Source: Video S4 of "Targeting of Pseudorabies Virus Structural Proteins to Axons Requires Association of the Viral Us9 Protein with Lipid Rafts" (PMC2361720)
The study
The authors ask how Us9, a small viral membrane protein, is involved in the sorting of viral structural proteins in neurons. They use PC12 cells, a rat pheochromocytoma line that becomes neuron-like and grows neurites in nerve growth factor, and rat sympathetic neurons.

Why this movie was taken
It is part of a live-imaging check of whether differentiated PC12 cells are a suitable model for Us9 work. The cells were infected at low dose with PRV 368, a Us9-null virus with a GFP-tagged capsid protein, and filmed from about 12 h after infection. Green puncta are capsids. The infected cell body is at the bottom of the field; an uninfected cell lies above it. Single panel, GFP only. Each frame is a 2D projection of about 15 confocal sections 0.5 µm apart, about 6.7 s per frame, for nearly 9 min (clock printed in hours:minutes:seconds). Scale bar 10 µm. Anterograde means away from a cell body along its neurite; retrograde means towards it.

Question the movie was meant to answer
Where are capsids in this field over time, and do any move, along which paths and in which direction?

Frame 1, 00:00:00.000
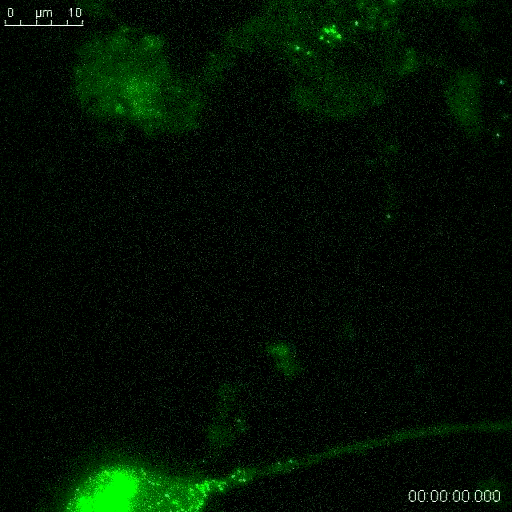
The infected PC12 cell is a virus factory joined to a long transport line. Herpesvirus capsids assemble in the nucleus, cross its envelope into the cytoplasm, and normally acquire tegument and a final membrane on Golgi- or endosome-derived vesicles. Microtubule motors then carry the particles, typically kinesins outward and dynein inward. In neurons, work on other PRV strains links Us9, with its partners Us7 and Us8, to the entry of viral particles into axons [PMC7010296]. With Us9 missing, this movie asks whether capsids enter and travel along a PC12 neurite, and whether any move between cells.

By about 12 h, late gene expression and assembly are well under way: capsid-GFP saturates what is probably the nucleus, and discrete capsids crowd the cytoplasm, especially where the soma tapers into the neurite. Some already lie in the first ten or so micrometres of the process. Farther out, the shaft carries only a diffuse signal, perhaps unassembled capsid protein, with no clear puncta.

The cells above show only a dim haze, possibly autofluorescence, without a bright nucleus that would indicate active capsid production. Yet a tight cluster of puncta and a few scattered ones lie over or near them. A single punctum also sits in the gap below the uninfected cell, and a dim one lies just outside the infected soma, away from its visible neurite. These could be particles passing between cells, but one frame cannot establish their origin, whether they are inside cells, or any direction of movement.

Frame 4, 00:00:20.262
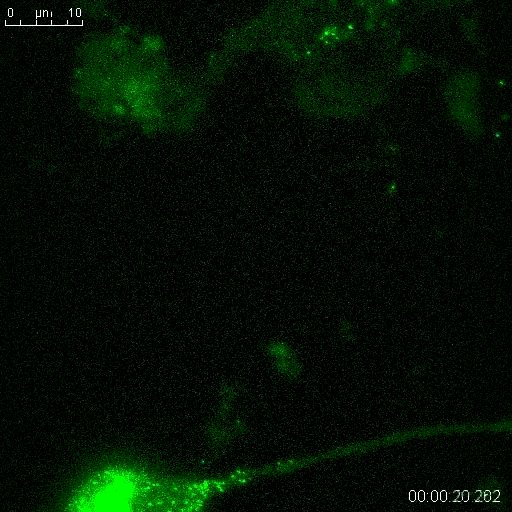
A capsid is being carried toward the uninfected cell, most likely by a microtubule motor. One isolated punctum in the gap below that cell moves about 4 µm closer to it in 20 s. Each step is longer than the last, so its speed rises from roughly 0.1 to 0.3 µm/s. Such steady, one-way travel is hard to explain by free diffusion. The punctum follows a faint line of signal, probably a thin process. If that process belongs to the cell above, the movement is retrograde and dynein is the likely motor, but the process's origin is not yet visible.

Within the uninfected cell, the compact cluster stays together while a neighbouring punctum creeps about 1 µm toward it. This hints that incoming particles gather there, perhaps near the microtubule-organizing centre.

In the infected cell, capsids remain crowded in the soma and first part of the neurite, and none is seen advancing along the distal shaft.

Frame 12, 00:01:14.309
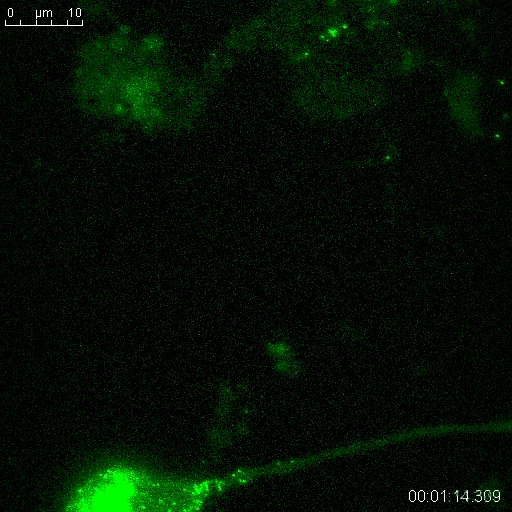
The capsid heading for the uninfected cell keeps its direction but loses its speed. It covers roughly 2 µm in the first 7 s, about 0.3 µm/s, then takes the remaining 47 s to creep less than 2 µm more, with near-stops. The earlier rise in speed was therefore one run, not a lasting acceleration. Two puncta beside the neighbouring cell barely move, so stage drift cannot explain the advance. Run-and-pause travel fits a microtubule motor that detaches, meets opposing kinesin or hits an obstacle, though the movie cannot distinguish these.

A faint strand trails behind the capsid, supporting travel along a thin process, but its link to the cell above remains unresolved.

A second particle now starts to leave the infected soma's vicinity. The dim punctum just outside that soma has rested in one place until about 40 s, then begins to move off, covering some 1.6 µm by the end. Rest followed by one-way departure suggests that it has just engaged a motor. It lies off the visible neurite, so it probably travels on another, unseen process.

Inside the uninfected cell, the clustered capsids shuffle locally and partly merge in projection. One neighbour moves slightly inward and another slightly outward, so steady gathering is less certain than I suggested. Capsids in the infected neurite still hold to its first part, with none advancing into the distal shaft.

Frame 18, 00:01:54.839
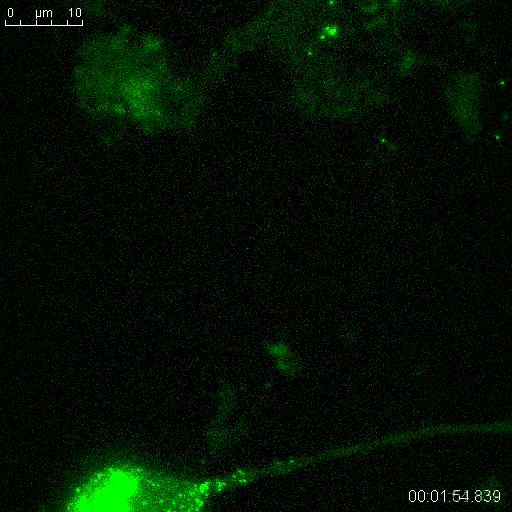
Capsid transport toward the uninfected cell resumes after the near-stall. The capsid we have been following stays put for about 7 s, advances in small steps, then covers almost 1 µm in the last 7 s (about 0.13 µm/s). Its path bends slightly as it nears the cell. Pause and restart in the same direction favour one dominant motor, probably dynein if this process belongs to that cell, over diffusion.

The second particle, which had just begun to leave the infected soma's vicinity, is now under way. It moves about 4.5 µm farther out, at up to 0.2 µm/s, then almost stops for the last 14 s. No process is visible there, so its carrier is uncertain, but its heading is steady and its stop-and-go motion resembles that of the first capsid.

Traffic inside the uninfected cell runs both ways. Beside the cluster, a close pair of capsids separates: one holds still while the other travels 2–3 µm away, mostly in one quick step, then disappears, perhaps out of the imaged depth. The cluster is therefore not simply a one-way sink. Capsids in the infected neurite still show no advance into the distal shaft.

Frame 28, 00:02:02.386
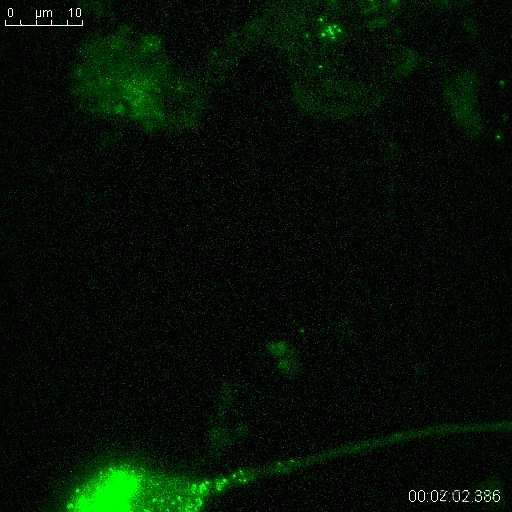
The tracked capsid enters the uninfected cell's outline and continues toward the capsid cluster, so it is being imported toward a cell body. It advances at roughly 0.2 µm/s, jumps more than 3 µm in about 7 s as it reaches the cell edge (0.5 µm/s), about 20 s into this interval, then slows. Inside, it follows a curve, first sideways and then inward, ending about 5 µm from the cluster after some 15 µm of path. (The clock prints minute 2, but it had already passed 02:42, so this is about 03:02, an interval of 67 s.)

Continuous movement from the gap into the soma supports the process belonging to this cell, making the transport retrograde and dynein the likely motor. The curve may follow microtubules around the nucleus toward the organizing centre, though neither is labelled.

The cluster now resolves into several separate puncta, so its capsids are mobile rather than fused.

The second particle keeps to one heading and gains about 8 µm on the uninfected cell. It resumes after its pause, passes over a dim patch of debris, where it slows and is hard to see, and emerges on the far side near the end. The single line of travel makes it very probably the punctum that left the infected soma's vicinity, following a process too thin to see. Capsids in the infected neurite still do not reach its distal shaft.

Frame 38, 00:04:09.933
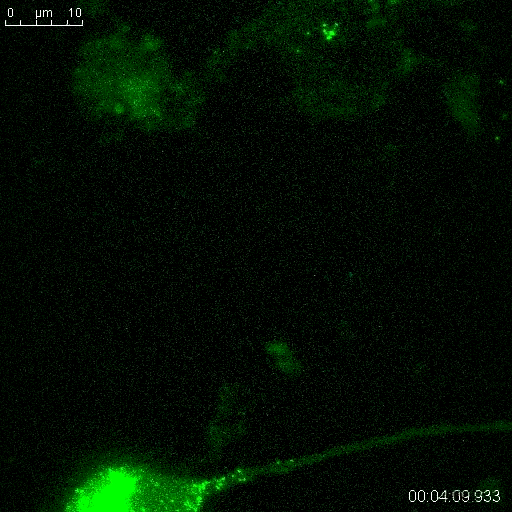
The second particle goes on being carried from the infected soma's side toward the uninfected cell, so the first capsid's trip was probably not a lone event. It covers about 9 to 10 µm in 67 s. It starts near 0.2 µm/s, slows almost to a stop, then resumes at about 0.25 µm/s on the same heading. This run-and-pause travel suggests a motor moving along an unseen process. Dynein, and so retrograde transport, is likely if that process belongs to the uninfected cell, but an outgrowth of the infected cell is not excluded. A much fainter speck now appears where this particle had rested beside the infected soma and shifts slightly along the same line, so another may be setting off.

Inside the uninfected cell, the imported capsid does not join the cluster. It creeps 2 to 3 µm farther away at roughly 0.05 µm/s, then apparently reverses about 4 µm in 13 s, if it is the same particle. Its earlier inward turn was therefore not committed delivery, and opposing motors may share control.

The cluster reshuffles without dispersing, and the infected neurite's distal shaft still receives no visible capsids.

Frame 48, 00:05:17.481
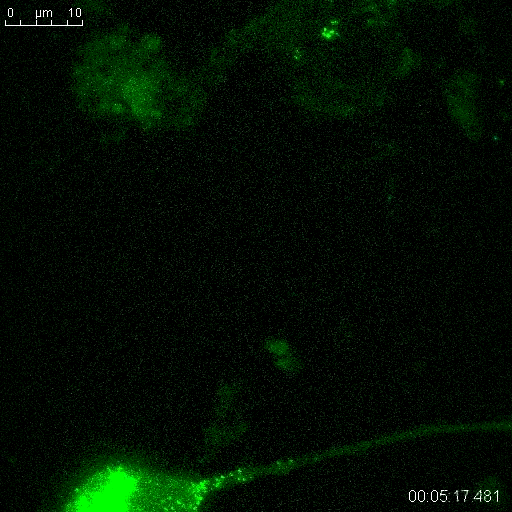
The second particle is carried on toward the uninfected cell in a sustained run, which strengthens the case that a shared route feeds this cell. It covers about 12 µm in 67 s with no reversal and no lasting stall, but unevenly: single 7 s steps below 0.1 µm/s alternate with others of 0.2 to 0.35 µm/s. It first travels obliquely, then turns toward the cell onto the faint strand in the gap, the same line the first capsid followed. Puncta beside the neighbouring cell barely shift, so drift is not the cause. A curved, one-way path shared by two particles fits microtubule transport along a single process, most likely by dynein if the process belongs to the uninfected cell, though its far end is still unseen.

Inside that cell, a capsid near the cluster moves 2–3 µm away, then returns in about 20 s, supporting control by opposing motors or switching between tracks. It ends beside another punctum, while the main cluster reshuffles and looks more compact in projection.

The infected neurite keeps its capsids in its first part, with none advancing visibly along the distal shaft.

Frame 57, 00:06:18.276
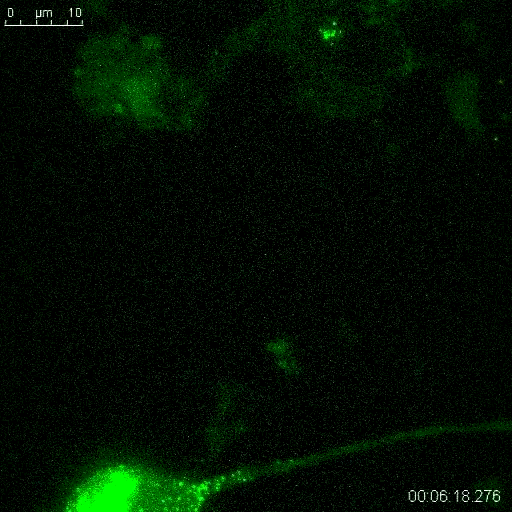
The second particle reaches the edge of the uninfected cell, so two particles have now approached this soma along a similar route. It creeps at first (under 0.1 µm/s for about 20 s), then accelerates to 0.2-0.3 µm/s and bends inward beneath the cell. It covers about 8 µm in the first 47 s. By the end only a very faint punctum remains, about 2 µm farther on at the cell's lower margin, so entry into the soma is likely but not yet shown. Slow-then-fast travel without reversal suggests that dynein dominates on the process, if it belongs to this cell.

Inside, control looks less one-sided. The pair beside the cluster separates: one capsid appears to move toward the cluster, while another shifts back and forth, ends about 2 µm farther out and is lost from view, by dimming or leaving the imaged depth. The cluster stays in place while its members rearrange.

In the infected cell, capsids remain in the soma and proximal neurite, with no visible anterograde run along the distal shaft.

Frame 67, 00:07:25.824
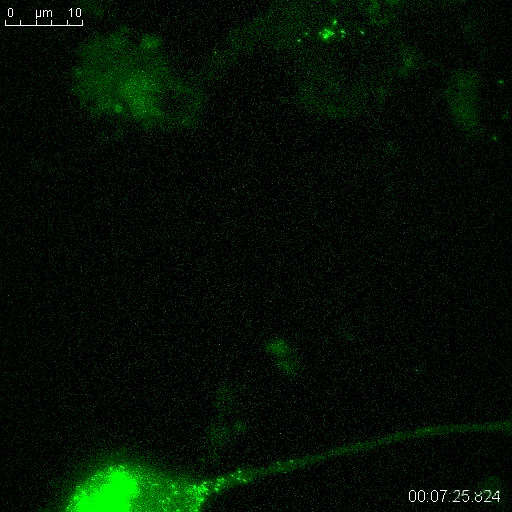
The uninfected cell's capsids spread out around the cluster, suggesting that this site exchanges particles with the surrounding cytoplasm. The cluster stays compact for about 20 s and by 35 s sends out a short lobe. On that side a capsid then lies 2–3 µm away, and by 54 s two separate ones flank the core; by the end they sit 3–4 µm out. On the side nearest the neighbouring cell, the first outlier is already about 4 µm from the core when it appears, so its departure was not seen. In the last 7 s an outlier there shifts some 2 to 3 µm, or is replaced by a different particle. A bright core remains throughout.

Outliers appear on opposite sides within tens of seconds while the core stays fixed, which rules out drift. Kinesin-driven excursions along microtubules radiating from an organizing centre, probably opposed by dynein, would explain this, but some capsids may simply have entered the imaged depth.

The second particle leaves one last faint trace, about 13 s into this interval: a single spot just inside the cell margin, almost exactly where the first capsid entered. Entry is therefore likely, but one dim frame does not prove it. No third traveller is clear in the gap; at most a very faint spot lingers on the route just past the debris. Capsids in the infected neurite still stay proximal.

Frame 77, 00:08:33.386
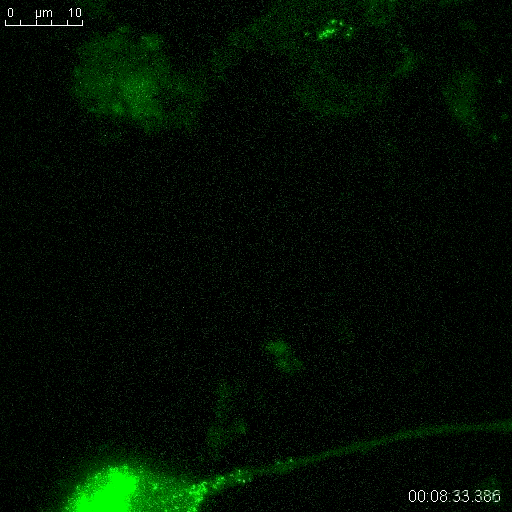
The uninfected cell keeps its capsids in a loose group and loses its outermost ones, so the recent spread was short-lived rather than sustained export. The farthest punctum on the side toward the neighbouring cell had held its outlying place for only one frame: it is gone within 7 s, while one lies closer in, as before. On the opposite side, two outliers persist for about 40 s; the outer one then vanishes and the inner one stays roughly where it was. The rest of the group narrows only slightly, from about 6 to 5.5 µm, around a core that lengthens. Return by dynein toward an organizing centre could remove an outlier, but no continuous inward run was seen, and the lost capsids may have left the imaged depth. Puncta beside the neighbouring cell barely shift, excluding drift.

No third traveller is clear in the gap. The infected neurite still holds its capsids within the first ten to fifteen micrometres, with no visible anterograde run beyond. That fits a sorting defect without Us9, but nine minutes of one cell cannot prove it. The clearest long-range traffic was toward the uninfected soma, probably retrograde; neither particle's release from the infected cell was seen.

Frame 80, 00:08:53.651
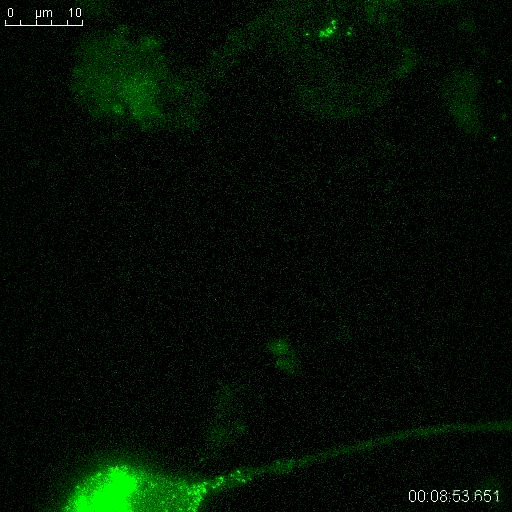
The uninfected cell holds its capsids in place over these last 20 s, with no new long-range run. The outlying punctum on each side of the cluster stays within about half a micrometre of its earlier position, some 5 to 6 µm apart, while one or two between the core and the outlier nearer the neighbouring cell fade or merge into the rest. The outliers are therefore not being swept back to the centre. They have probably paused, through balanced opposing motors or loss of motor attachment.

No traveller is distinguishable in the gap. The infected neurite still keeps its visible capsids within about the first 12 µm; the outermost hold their positions and only flicker in brightness. Over nearly nine minutes, then, directed long-range movement was seen only toward the uninfected soma, probably retrograde. That supports working capsid transport in PC12 processes, while the apparent lack of anterograde runs is consistent with the absence of Us9 but does not establish its cause.

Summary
The infected PC12 cell makes GFP-labelled capsids, and motors, probably on microtubules, move them. From 00:00 to 08:53, capsids crowd its cytoplasm and about the first 12 µm of its neurite, while the distal shaft shows only diffuse signal.

The uninfected cell already holds a capsid cluster at 00:00, so transfer, if that is its source, began earlier. One capsid in the gap moves about 10 µm toward this cell by 01:54, in runs and pauses. It enters the cell's outline at about 02:15, comes within 5 µm of the cluster by 03:02 and then wanders without clearly joining it. A dim particle rests beside the infected soma until about 00:40, leaves, crosses the whole gap and joins the first capsid's route. It reaches the uninfected cell's margin at 06:18, with one last faint spot just inside at 06:31.

Inside that cell, the cluster reshuffles; outliers flank it by 07:25, and some are gone by 08:33. Opposing dynein and kinesin activity would explain this, but no motor or microtubule is labelled.

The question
The movie largely answers this. Capsids occupy the infected soma and proximal neurite, a cluster in the uninfected cell, a few nearly stationary spots beside its neighbour, and one narrow route between the two cells.

Two particles make long moves along that route, both toward the uninfected soma: the first from 00:00 to about 03:00, the second from about 00:47 to 06:18 or slightly later. Neither turns back in the gap. A third, much fainter one may start at about 03:50. Averaged over the movie, a faint strand underlies the route. It is brightest near the uninfected cell, fades toward the infected one, and lacks the strong diffuse signal of the infected cell's own neurite. It is therefore probably the uninfected cell's process, which makes the transport retrograde. A companion film of apparently the same infected cell (Video S3) shows at least six more particles leaving the soma's edge outward along this route.

No anterograde run appears along the visible infected neurite. In the companion Video S1, with a different PRV strain (GS443), capsids fill the neurites and move outward, so PC12 neurites can carry them. Release and cell-to-cell transfer were not seen, and single cells cannot by themselves assign the difference to Us9.

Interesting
1. Capsids in the uninfected cell stay grouped yet rearrange with their surroundings (07:05 to 08:53). The site may be a microtubule-organizing centre where capsids wait before nuclear docking, or an endosomal trap. I am confident of the rearrangement, unsure of the site. Label centrosome, nucleus and endosomes; depolymerize microtubules.

2. Both travellers move in slow, uneven steps, mostly 0.05 to 0.3 µm/s, whereas PRV particles moving retrogradely in peripheral axons were recorded at 1 to 4 µm/s during runs [PMC8906396]. They may be carried inside endosomes or by weakly engaged motors. Confidence is moderate, because 6.7 s sampling and projection hide fast bursts, and the other work averaged only fast steps. Image faster with capsid, envelope and membrane labels, and inhibit dynein.

3. Capsids in the infected neurite stop near 12 µm throughout, while particles beside the same soma travel far along another process. A local barrier, like the axon initial segment's filter, or failed kinesin recruitment could hold them. In other neurons, Us9-null particles could not be detected in axons, and forced recruitment of the kinesin Kif1a restored sorting in mutants lacking Us7, Us8 and Us9 [PMC7010296], which favours failed recruitment. The boundary is clear in this cell; its cause is a guess. Compare Us9-null and Us9-restored virus across many neurites, staining for ankyrin G.

